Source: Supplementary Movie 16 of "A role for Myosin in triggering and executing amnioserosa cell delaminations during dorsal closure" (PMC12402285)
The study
The authors film living Drosophila embryos during dorsal closure, when the epidermis closes over the amnioserosa, an extra-embryonic tissue. Some amnioserosa cells leave the sheet basally (delaminate) during this period. The authors study how myosin activity and caspases relate to these events.

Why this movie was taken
It follows caspase activity in an embryo with no myosin perturbation (AS-GAL4, ECad:mT/UAS-GC3Ai). Red is E-cadherin tagged with mTomato, marking cell junctions. Green is GC3Ai, expressed in the amnioserosa, a GFP-based sensor that fluoresces only after caspase cleavage. Single panel showing the whole tissue; whole-tissue films were confocal stacks shown as maximum projections. The printed clock runs from 0 to 84 min over 43 frames, about 2 min apart. Scale bar 10 µm. Which end is anterior is not labelled.

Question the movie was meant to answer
In which amnioserosa cells, and when, is GC3Ai caspase signal detected during dorsal closure?

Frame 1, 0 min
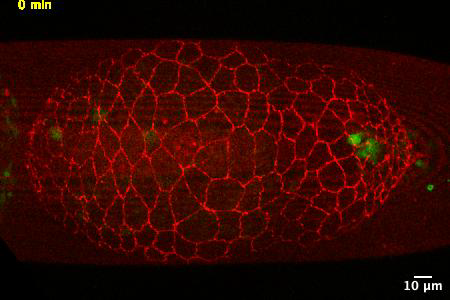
The amnioserosa is a sheet of large, flat cells filling the dorsal gap of the embryo, joined by E-cadherin junctions and surrounded by epidermis. In dorsal closure generally, actomyosin pulses and sustained apical contraction shrink these cells, while an actin cable at the epidermal edge and zippering at the two corners (canthi) close the gap. A minority of cells lose their apical surface and leave basally, and the rest are removed around the end of closure. GC3Ai becomes fluorescent only after caspase cleavage, and its fluorophore takes time to mature, so signal marks cells where caspase has already acted, with a delay. With myosin unperturbed, the movie asks which cells those are and whether signal precedes their exit.

Closure is still at an early stage: the opening is a broad ellipse, and most central cells keep wide polygonal apices with continuous junctions. Cells are smaller and more crowded toward both ends. Caspase signal is sparse, strongest in a rounded cluster near one canthus, probably cells or fragments already dying, though the projection hides whether they lie in or beneath the sheet. Fainter patches sit near the other end, one over a small-apexed cell among larger neighbours, a candidate for delamination. Most amnioserosa cells show no detectable signal.

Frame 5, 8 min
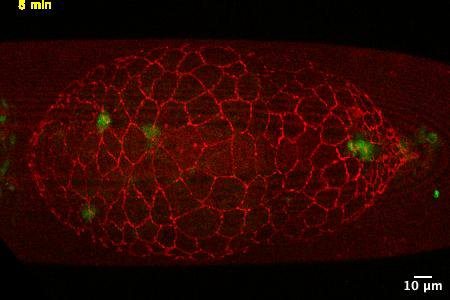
Caspase activity is showing up in a few more single amnioserosa cells, each isolated among negative neighbours rather than spreading as a wave. In the half away from the bright cluster, one faint GC3Ai patch, already lying where several junctions converge, brightens steadily and becomes compact. A second strengthens more slowly over a small cell whose apex, still open at 0 min, appears to narrow to a slit by 6–8 min; faint signal is therefore present before that apex has closed. A third, barely detectable at the start, emerges nearer the epidermal margin. Neighbours closing over a shrinking apex would fit delamination, but the projection cannot show whether these cells are still in the sheet. The rise probably reflects sensor cleavage and maturation, although a body moving up toward the surface could also look brighter.

The patch closest to that canthus fades, perhaps because its cell sank or was cleared. In the bright cluster, two bodies shift until they overlap in projection, as loosely held dying cells or debris could. The opening narrows by only about 5%, and most amnioserosa cells remain without detectable signal.

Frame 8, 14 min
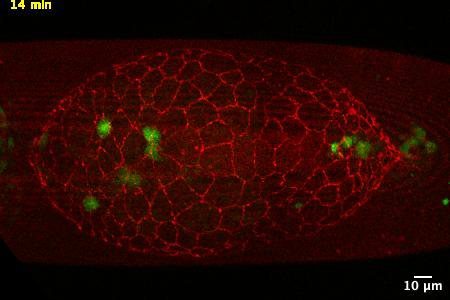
Caspase signal is building in more amnioserosa cells, still at separate sites. The GC3Ai patch at the converging junctions brightens and lengthens into two lobes, with the second lobe appearing by 10 min and filling in by 14 min. It lies in a narrow strip between large, negative neighbours, which fits a cell squeezed to a sliver as they close over it, though it could be two adjacent dying cells or a fragmenting one. Nearby, a new diffuse patch emerges from almost nothing within about 4 min, and the cell nearer the margin also strengthens. Each probably reflects sensor already cleaved and now maturing, so caspase acted earlier.

The cluster near the opposite canthus separates into distinct rounded bodies, as loose, individual dying cells would. More such bodies show just beyond that canthus, perhaps internalised amnioserosa cells beneath the epidermis. That canthus advances slightly inward, while most of the sheet stays intact and negative.

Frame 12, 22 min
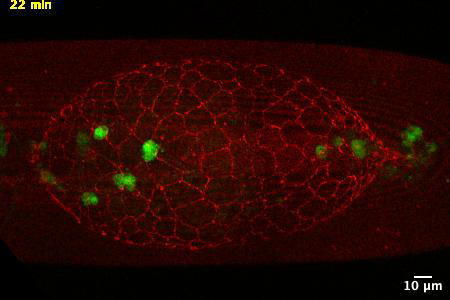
The brightest caspase-positive cell is rounding up, probably collapsing as it leaves the sheet. Its two GC3Ai lobes draw together from about 18 min and form one compact body by 22 min, which fits a single dying cell that was pinched earlier, though two overlapping neighbours could look alike. Neighbouring junctions still radiate toward it, fitting surrounding cells closing over its apex, though the projection cannot show whether it has already dropped below them.

The formerly diffuse patch brightens steadily into a two-lobed shape, so its signal lags behind the first cell's. Near that same canthus, a new faint patch appears by 20–22 min and another strengthens at the epidermal margin, keeping activation staggered among separate cells. In the opposite cluster, the innermost body drifts about 7 µm away from its canthus while the junctions around it hardly move, as expected of a loose, internalised cell or debris lying free of the sheet.

The opening narrows steadily by roughly a tenth as the flanks approach, while most amnioserosa cells remain without detectable signal.

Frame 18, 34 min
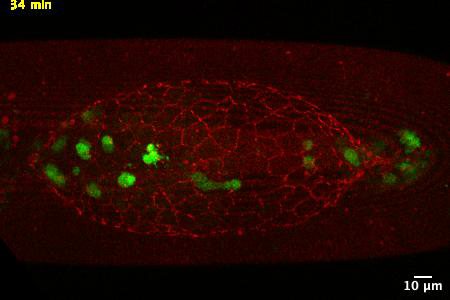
Caspase signal now reaches the middle of the amnioserosa, while cells of the first group break up. The brightest GC3Ai body starts to bleb by 24 min, is clearly lobed by 28–30 min and sheds small specks by 34 min, as expected of apoptotic fragmentation. Two bodies nearer the same canthus each split for a few minutes into a small round piece and a larger, dimmer one, so break-up is not confined to the brightest cell.

In the central sheet, an elongated patch rises from barely detectable at 26–28 min to a band nearly 30 µm long with swollen ends. It is probably one cell stretched or squeezed between neighbours. A junction still crosses it near one end at 30 min, so either part of it lies beneath a neighbour or two abutting cells contribute. It fills in over about 6 min without passing through a compact stage, so here signal precedes any rounding.

Near the first group's canthus, the margin patch strengthens and new faint patches appear, giving that end the most positive cells. Closure keeps the pace of the previous interval, about 1.4 µm per min: the opening narrows by about a sixth, and the opposite canthus advances roughly 10 µm, consistent with zippering. Most cells remain negative as their apices shrink, so tissue contraction proceeds without detectable caspase signal in them.

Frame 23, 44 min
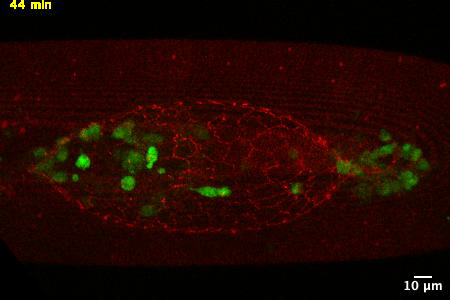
Caspase activation is spreading through the half of the amnioserosa that led earlier, while the long central cell contracts. New GC3Ai patches appear beside the fragmenting cell from about 38 min, and others strengthen near both flanks. They are broad and dim, as expected if sensor is maturing in cells that have not yet compacted, though deeper cells could look similar. Junctions are hard to trace among these positive cells, so either adhesion is being lost or they lie below the focal planes.

The central band brightens and shortens from nearly 30 to about 20 µm, leaving a tapered tail; this favours one collapsing cell. Two compact bodies in the first group fade out by 42–44 min, including the one that brightened first. They probably sank or were cleared; GC3Ai-type GFP is also quenched in acidic phagosomes (PMC7612538), so an engulfed corpse could go dark before it is digested.

The opening narrows by about another 15%, and the opposite canthus advances roughly 10 µm, reaching the positive cell there. More bodies accumulate beyond it, consistent with amnioserosa being internalised behind the zipper. Many central cells still contract without detectable signal.

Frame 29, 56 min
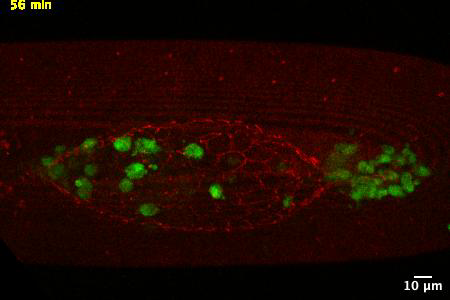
The later caspase-positive cells now follow the leaders: broad and dim first, then brighter and compact. The patches beside the fragmenting cell and near both flanks strengthen, and the more central flank cell draws in from a dim patch about 17 µm long at 46–48 min to a rounded body about 12 µm across by 56 min. This supports the idea that sensor was maturing in cells still to collapse, although movement toward the surface could add brightness.

The central cell finishes collapsing by about 50 min, shrinking from 20 to about 10 µm. The fragmenting cell narrows, dims and is reduced to specks by 54–56 min, and an older body near that canthus also fades, probably through breakdown, engulfment or sinking.

The opening narrows by another 15%. The canthus beside the large cluster advances by more than 10 µm, and the other, which had stayed nearly in place, now begins to move inward by several µm. Behind the cluster-side canthus, rounded bodies become brighter and more numerous, fitting death of internalised amnioserosa. Its neighbouring in-sheet cells still show junctions and mostly little or no signal.

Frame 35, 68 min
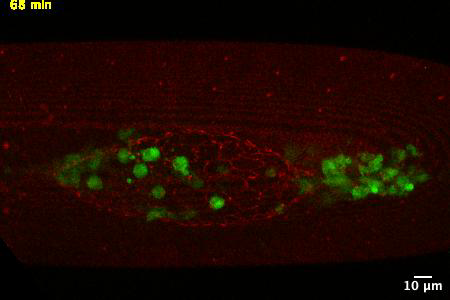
Caspase-positive cells are being broken down and cleared while new ones appear, now along the epidermal margin. In the leading half, the broad cell beside the original fragmenting site rounds up by 62 min and its neighbour dims, with small fragments appearing between them. A weaker nearby body is lost by about 62 min, probably by engulfment or sinking. The more central flank cell, compact at 56 min, becomes pointed by 64–66 min, toward a separate dim patch that emerges next to it by 68 min; this could be early fragmentation or a neighbour becoming positive.

From 60 min, an elongated GC3Ai patch emerges and lengthens along one epidermal edge; another appears just beyond the opposite edge from 64 min. These are probably peripheral amnioserosa cells tucked under epidermis, where cells are known to leave the sheet as well as at the canthi (PMC10775355).

The opening narrows by roughly another 14%; the canthus beside the large cluster advances about 10 µm and the other by several µm. Just behind the first, broad patches brighten into compact bodies. This fits death after internalisation, although caspase could have acted before the zipper passed and the signal matured later. Faint patches now appear among the neighbouring in-sheet cells, but most there retain junctions without clear signal.

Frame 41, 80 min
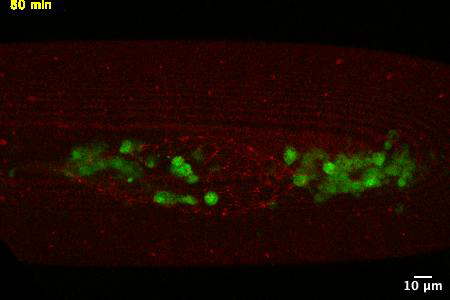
The amnioserosa is now dying mostly at its two ends and edges, while the narrowing centre still contracts largely without caspase signal. In the leading half, the broad rounded cell shrinks from about 74 min to a small remnant by 80 min, and two nearby bodies fade by about 76 min, probably engulfed or sunk. The tailed flank cell becomes a lobed chain; its far end was a separate dim patch that brightens by 74 min, so this may be a dying neighbour as well as fragments. Beside the chain, a new faint patch appears in the sheet from about 76 min, so activation in the central sheet has not stopped. The compact body from the long central cell stays round throughout, so the delay before breakup varies.

The patch along one epidermal edge brightens into two lobes, while that beyond the other edge rounds up. Beside the large cluster, two canthal patches also become compact, and signal in both canthal groups grows more confluent, fitting accumulating internalised cells. A faint body inside that canthus fades from view; it is probably a remnant of the original cluster, dim since before 50 min, rather than a newly activated cell. The opening narrows by nearly a fifth.

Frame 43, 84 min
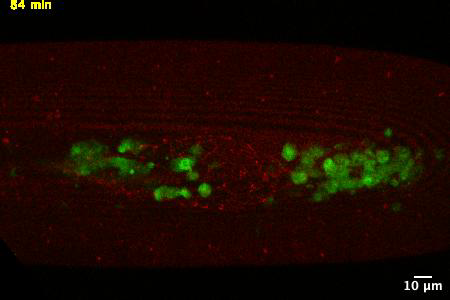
The amnioserosa reaches the end of the recording with its centre still contracting and closure incomplete, as the flanks bring the opening down by roughly another tenth. The two-lobed patch at the epidermal edge and the neighbouring round body move inward with that flank by several µm, so dying peripheral cells probably travel with the closing tissues. Central junctions crowd together and look broken, partly because E-cadherin signal has dimmed over the recording. GC3Ai signal among them is limited to two faint patches, one of which, beside the lobed chain, is still brightening; since the sensor lags, other recent caspase activation there cannot be excluded.

In the lobed chain, one end lobe disappears by 84 min, leaving a bright clump and a smaller body. It may have sunk, broken down or slipped behind the clump in projection. Behind the large-cluster canthus, signal stays a confluent mass in which only a few round bodies stand out, fitting internalised cells packed together. Caspase signal thus began in a canthal cluster and scattered single cells, and later became concentrated at the canthi and edges.

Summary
The amnioserosa fills the dorsal gap, and its contraction works with the epidermal cable and zippering to close it. Here the opening narrows from roughly 120 to 40 µm between 0 and 84 min, and closure is still incomplete. Most cells shrink their apices while keeping E-cadherin junctions and showing no detectable GC3Ai signal.

A minority take another route. At 0 min, caspase signal marks a cluster near one canthus and a few faint cells toward the other. By 14 min, separate cells in that other half have brightened, one of them where neighbouring junctions have closed over a small apex. From 26–34 min, signal appears in a long central cell that collapses to a compact body by about 50 min. Other cells repeat the sequence from dim and broad to bright and compact, and some then fragment or disappear, probably by engulfment or sinking. Positive bodies are visible behind the cluster-side canthus by 14 min and accumulate steeply from about 34–44 min, fitting amnioserosa internalised by zippering. By 84 min signal is concentrated at both ends, with a few bodies between.

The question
The movie answers this partly. Caspase signal is present from the start, in a cluster near one canthus and in scattered cells of the opposite half (0 and 14 min). It reaches a central cell by 34 min, more cells of the leading half by 44 min, and the epidermal margins by 60–68 min. It becomes densest at the canthi by 84 min, especially behind the cluster side, while a new faint patch still rises in the central sheet from about 76 min. Many central cells contract without detectable signal. In one cell, faint signal overlies a small apex that is still open at 0 min and appears closed to a slit by 8 min, so signal can precede apex closure. The movie does not establish which of the other cells are delaminating, or whether this order is general: projection hides depth, junctions are hard to trace around many positive cells, and sensor maturation delays the signal.

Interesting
1. The two halves differ: one has scattered positive cells within the opening, while the other has mainly loose bodies and a growing mass behind its canthus. Death may be local at one end and follow internalisation at the other, although cells are also known to leave the sheet at the canthi and along the epidermis (PMC10775355). In the authors' unperturbed Apoliner embryo, reporter particles also gather at the ends, chiefly at one canthus. I am confident of the pattern in this embryo, less of the cause. Test with several embryos of known orientation, depth-resolved imaging and slowed zippering.

2. The long central cell is caspase-positive while still nearly 30 µm long, and rounds up about 20 min later. Caspase may drive its collapse, or neighbours may squeeze an already dying cell. I am moderately sure of the order and unsure of the cause. Test by inhibiting caspase in single cells, or laser-cutting neighbouring junctions, while imaging myosin.

3. Positive bodies last for different times: some shrink away within about 6 min, while others stay round for more than 30 min. Clearance may depend on access to phagocytes. This is tentative, since sinking also dims cells and GFP of this sensor type is quenched in acidic phagosomes (PMC7612538). Test by imaging labelled haemocytes with an acid-tolerant caspase sensor through depth, and by removing haemocytes or the engulfment receptor Draper.

